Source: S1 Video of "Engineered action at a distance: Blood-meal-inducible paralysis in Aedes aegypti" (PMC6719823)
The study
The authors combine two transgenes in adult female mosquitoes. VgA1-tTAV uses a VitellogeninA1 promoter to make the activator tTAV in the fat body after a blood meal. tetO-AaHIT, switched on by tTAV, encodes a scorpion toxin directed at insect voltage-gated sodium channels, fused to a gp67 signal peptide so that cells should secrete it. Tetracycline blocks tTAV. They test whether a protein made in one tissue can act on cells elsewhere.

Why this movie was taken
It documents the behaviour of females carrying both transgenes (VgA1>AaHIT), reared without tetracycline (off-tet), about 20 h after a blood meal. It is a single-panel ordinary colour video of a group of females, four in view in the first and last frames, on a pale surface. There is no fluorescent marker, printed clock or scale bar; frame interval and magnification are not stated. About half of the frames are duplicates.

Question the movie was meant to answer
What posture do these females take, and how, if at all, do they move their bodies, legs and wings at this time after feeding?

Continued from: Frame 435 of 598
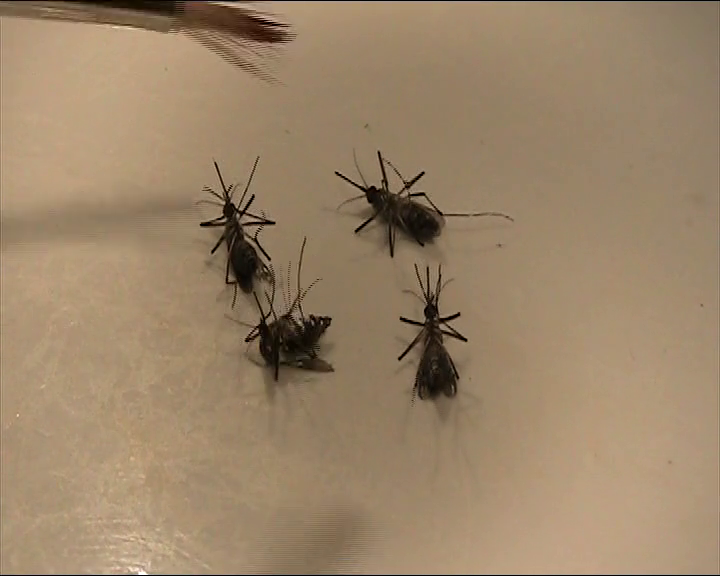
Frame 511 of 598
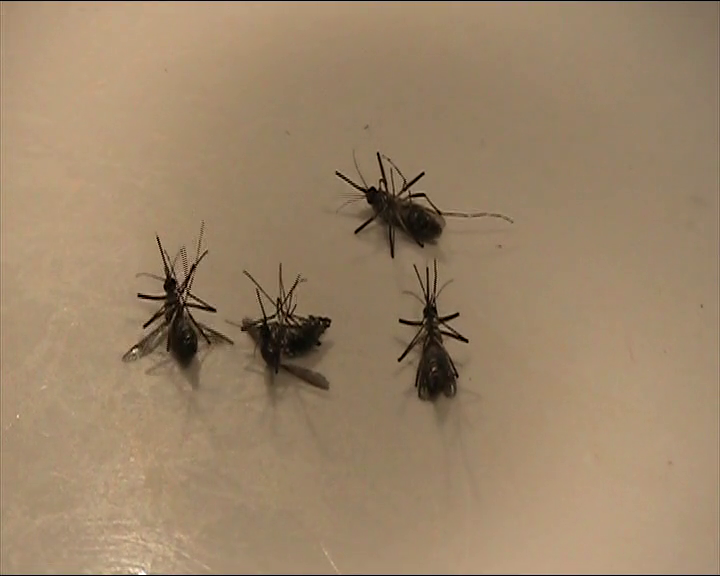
The leftmost female's leg motor neurons still drive strong movement when she is handled, but she regains no posture. After the bristles pass her front end her legs jerk, and a hind leg extends past her abdomen and keeps lengthening while the brush is away, so a touch-evoked or coincident discharge explains it better than direct pushing. The returning brush then lifts her clear of the surface and drops her on her side, without a wingbeat that can be recognised in the blur, and later shifts her beside the spread-winged female. She ends on her back with both wings splayed, her forward legs still flicking after the brush has gone. The turn may have exposed those wings.

Untouched neighbours give cleaner evidence. The fourth female extends a hind leg beyond her abdomen, holds it, then withdraws it, while the upper female's extended hind leg rises and falls repeatedly. This fits irregular motor-axon firing, probably from AaHIT. The spread-winged female stays tipped, her wing swinging further from her abdomen and her legs gathering into a tighter fan, so her own muscles may also be active.

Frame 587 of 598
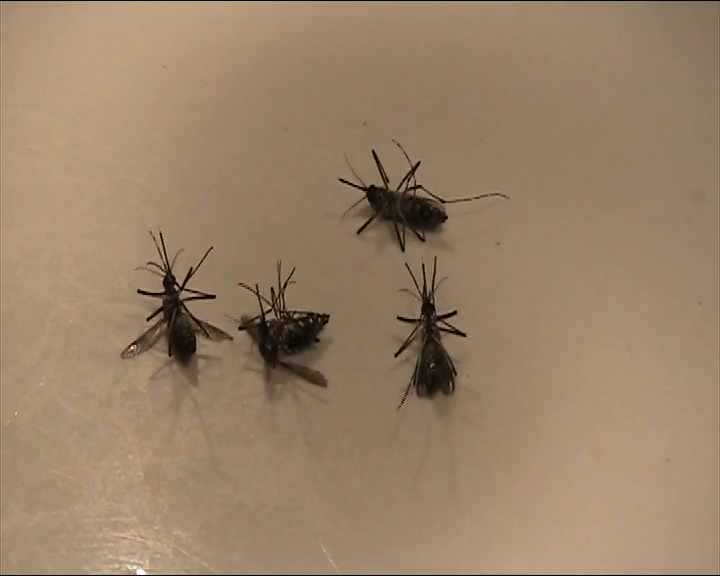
With no brush in view, all four females keep moving their legs, so the firing needs no ongoing touch. The fourth female shoots a hind leg far past her abdomen, holds it, pulls it in, shows the opposite hind-leg end briefly, then is swinging the first leg out again at the end. The leftmost lowers a long forward leg and draws a hind leg in beside her abdomen, then flicks only leg ends. The tipped female flicks different raised legs in turn. The upper female keeps her hind leg extended, its end rising and dipping, and once her whole body rolls slightly in a single quick step as that leg jerks, although nothing touches her.

That roll is the nearest thing to a self-driven body movement here, but it does not right her. Each animal runs on its own timing, and no leg plants, which fits irregular motor-axon discharge. Damage confined to the fat body would more likely leave a female sluggish than twitching, so this supports AaHIT reaching nerves through the haemolymph, though only tetracycline-treated or single-transgene females could confirm the cause. Wings that remain splayed without beating suggest that flight drive is lost or too disordered to produce strokes.

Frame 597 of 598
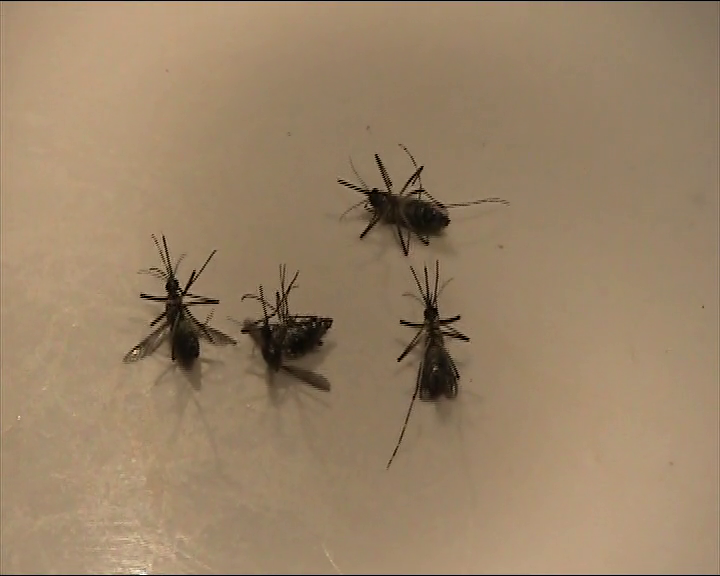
The fourth female's leg motor neurons drive one more isolated extension: with no brush near, the hind leg that had begun swinging out shoots far past her abdomen in the first half of the interval, then stays extended. Her body, wings and forward legs hold their posture. A fast stroke passing into a hold fits a motor-axon burst followed by sustained contraction, probably from AaHIT keeping motor nerves active. The tipped female curls the end of one raised leg, while the leftmost and upper females barely change.

In these last frames all four animals jolt together by the same small amount, which points to camera or surface shake rather than shared tremor.

The movie ends with females alive and moving single limbs, but unable to stand or fly. Secreted toxin reaching nerves remains the likely cause, untested here without controls.

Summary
After a blood meal, VgA1 should make fat-body cells produce tTAV, and without tetracycline tTAV should switch on AaHIT. The gp67 signal should send the toxin into the haemolymph, which bathes nerves and muscles. AaHIT is known to excite insect motor nerve endings through their sodium channels, so muscles contract without coordination (PMC6678123). The movie shows only the behaviour, about 20 h after feeding.

All four females are off their feet at frame 1, and all four move legs by frame 77, before the brush touches any of them. The brush moves the fourth female (77–181), turns the upper one (206–218), and later handles the leftmost and spread-winged females (341–495). None visibly rights herself, steps or flies. With the brush away, single legs still flick or stay extended (1–77, 253–329, 511–597), each animal on its own timing, and the spread-winged female's wing flicks repeatedly (95–175). This fits excitatory paralysis by secreted toxin, but no toxin-free control is shown.

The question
The movie answers the descriptive question clearly, for these four females. They lie on their backs or sides with legs raised, bent or stretched, and some wings splayed (1, 253, 597). Bodies mostly stay still unless pushed; one drop soon after handling (431–433) was probably toppling, and the untouched upper female rolls slightly once (528–530). Legs move singly: they flick, withdraw, or shoot past the abdomen and hold (1–159, 253–329, 511–597). Wings splay, tilt between broad and edge-on, and in one female flick for many frames, without strokes that lift a body; frame sampling and blur could hide faster vibration. In a companion movie of the same genotype and stage, a female's raised wing is smeared as if vibrating. Whether fat-body toxin reached neurons is answered only partly: the behaviour fits, but neither toxin nor nerve firing is seen.

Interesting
1. The upper female's hind leg stays extended while its end rises and falls (271–597), and other females also shoot a hind leg backward. Extensor motor neurons may be more affected than flexors, or unloaded legs may simply come to rest this way. Low confidence; record from both muscle groups and score joint angles against tetracycline-fed sisters.

2. One wing of the untouched spread-winged female alternates between broad and narrow every few frames (95–175), while the other mostly holds. In other flies steering muscles at the hinge contract once per nerve spike, while power muscles do not follow single spikes (PMC3965378), so irregular firing could twitch a hinge without producing strokes. Moderate confidence in the movement, low in the cause; combine high-speed video with steering- and power-muscle recordings in tethered females.

3. The leftmost female's hind leg extends just after the brush passes her front end and lengthens with the brush away (450–460); she also flings a leg out as the brush passes over (241–247). Touch or air signals may still reach leg motor neurons, but spontaneous firing could coincide. Low confidence; deliver timed touches and compare leg latencies with untouched periods, then cut the leg nerve to see whether twitching persists, which would show that firing can arise peripherally.

